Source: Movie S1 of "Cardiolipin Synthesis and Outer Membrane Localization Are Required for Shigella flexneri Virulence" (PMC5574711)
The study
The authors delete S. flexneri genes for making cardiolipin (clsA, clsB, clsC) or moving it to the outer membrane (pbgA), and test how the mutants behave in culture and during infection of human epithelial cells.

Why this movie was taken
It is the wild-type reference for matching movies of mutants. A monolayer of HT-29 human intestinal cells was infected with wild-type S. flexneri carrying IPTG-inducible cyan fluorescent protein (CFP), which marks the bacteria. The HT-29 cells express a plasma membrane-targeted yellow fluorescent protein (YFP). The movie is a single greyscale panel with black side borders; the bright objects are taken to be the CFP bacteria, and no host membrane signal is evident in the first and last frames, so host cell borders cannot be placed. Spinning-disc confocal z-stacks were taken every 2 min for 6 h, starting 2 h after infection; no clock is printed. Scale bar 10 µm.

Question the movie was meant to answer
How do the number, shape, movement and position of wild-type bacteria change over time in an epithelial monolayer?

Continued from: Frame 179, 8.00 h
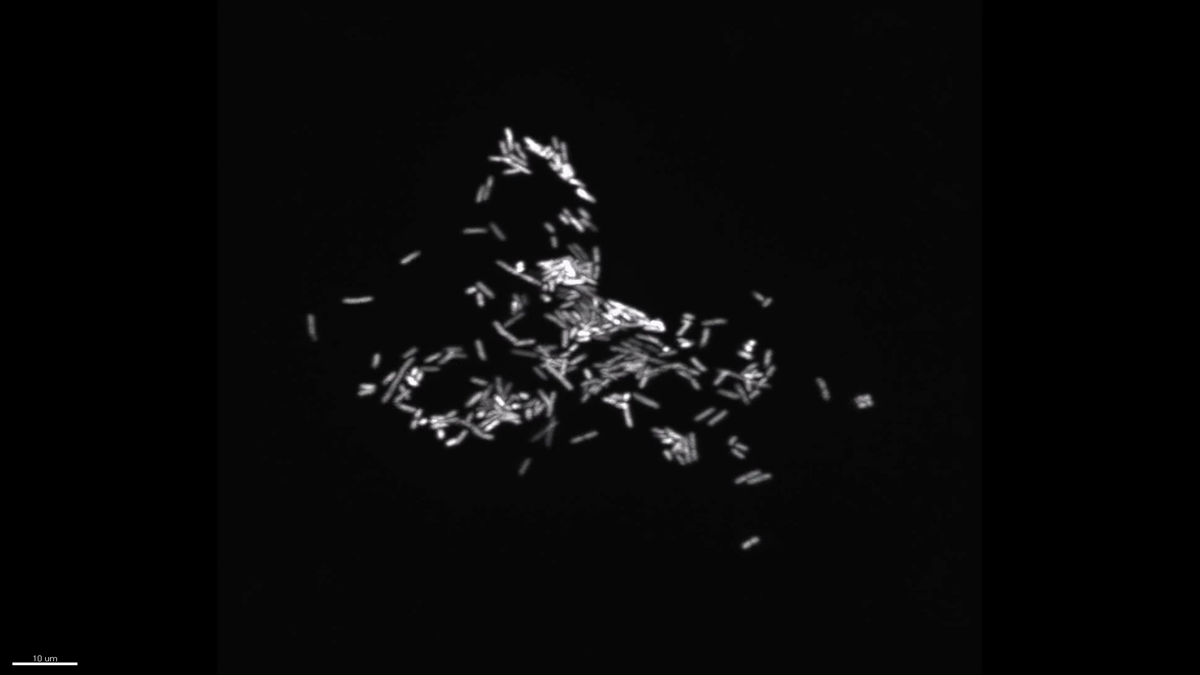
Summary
Wild-type *Shigella flexneri* multiplies inside the HT-29 monolayer while spreading in bursts. From other work, the bacteria divide in host cytosol, and polar IcsA recruits N-WASP and Arp2/3 to build actin tails that push them into neighbouring cells. Neither actin nor host membranes are visible here, so both the motor and cell crossing are inferred.

Three rods at 2.00 h became five by 2.47 h and about 17 by 3.52 h. Some daughters scattered within minutes, at apparent speeds of 4 to 9 µm/min, while others packed into still clusters. Those clusters opened abruptly between about 3.8 and 4.6 h, probably by escaping confinement or starting actin motility. The patch was about 40 µm across at 4.29 h and reached 80 µm by 5.07 h. Bacteria then mainly filled it, reaching about 120 by 6.15 h. Afterwards, scouts ran outward, stalled or came back, so the width fluctuated between roughly 60 and 93 µm. By 8.00 h, roughly 240 bacteria occupied about 87 µm.

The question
The movie answers this partly. Number and shape are the clearest. Visible bacteria rose from three (2.00 h) to about 17 (3.52 h), 55 (5.07 h), 120 (6.15 h) and roughly 240 (8.00 h). The late counts are approximate because rods overlap, which may explain part of the apparent slowing of growth. The bacteria stayed short, mostly 2 to 5 µm. The 7 µm object at 6.15 h proved to be joined daughters at 6.18 h, but a dim 7 µm rod at 7.49 h showed no gap, so division occasionally lags. Movement was uneven and often reversible, but 2 min sampling leaves many tracks uncertain. Position changed from scattered singles to a dense patch with outposts (7.26 and 8.00 h). Whether bacteria entered new host cells is not answered. In the companion movies, the clsA mutant forms filaments exceeding 20 µm and the pbgA mutant stays in two packed patches, so the short, scattering rods here are a useful reference.

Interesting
Compact clusters stayed still, then released rods within minutes (3.82 to 4.56 h). Escape from a vacuole formed during cell-to-cell spread, as tracked in HT-29 cells (PMC4236203), or delayed actin assembly could explain this. An entry vacuole is less likely for the first cluster, whose parent had already been moving. I am confident of the release, but not its cause. Imaging galectin-3, which marks ruptured vacuoles, alongside LifeAct would separate these.

Two groups stopped growing while their neighbours multiplied. One parallel pair near the lower rim, if correctly followed, kept two rods of about 3.5 µm from 6.15 to 8.00 h, and the outermost cluster stayed at about four short rods over the same time. A rod in the upper group meanwhile grew at roughly a 45 min doubling time. These bacteria could be growth-arrested, dying or held by host defences such as septin cages. Confidence is moderate to high for the lack of growth and low for its cause. Single-cell tracking with a viability or growth reporter and septin labelling would test this.

By 8.00 h, bacteria outline empty areas, notably at the lower left and beneath the upper arch. Nuclei or host-cell edges could exclude or guide them, but chance is possible, so confidence is low. Nuclear and membrane labels, compared with randomised positions, would test it.

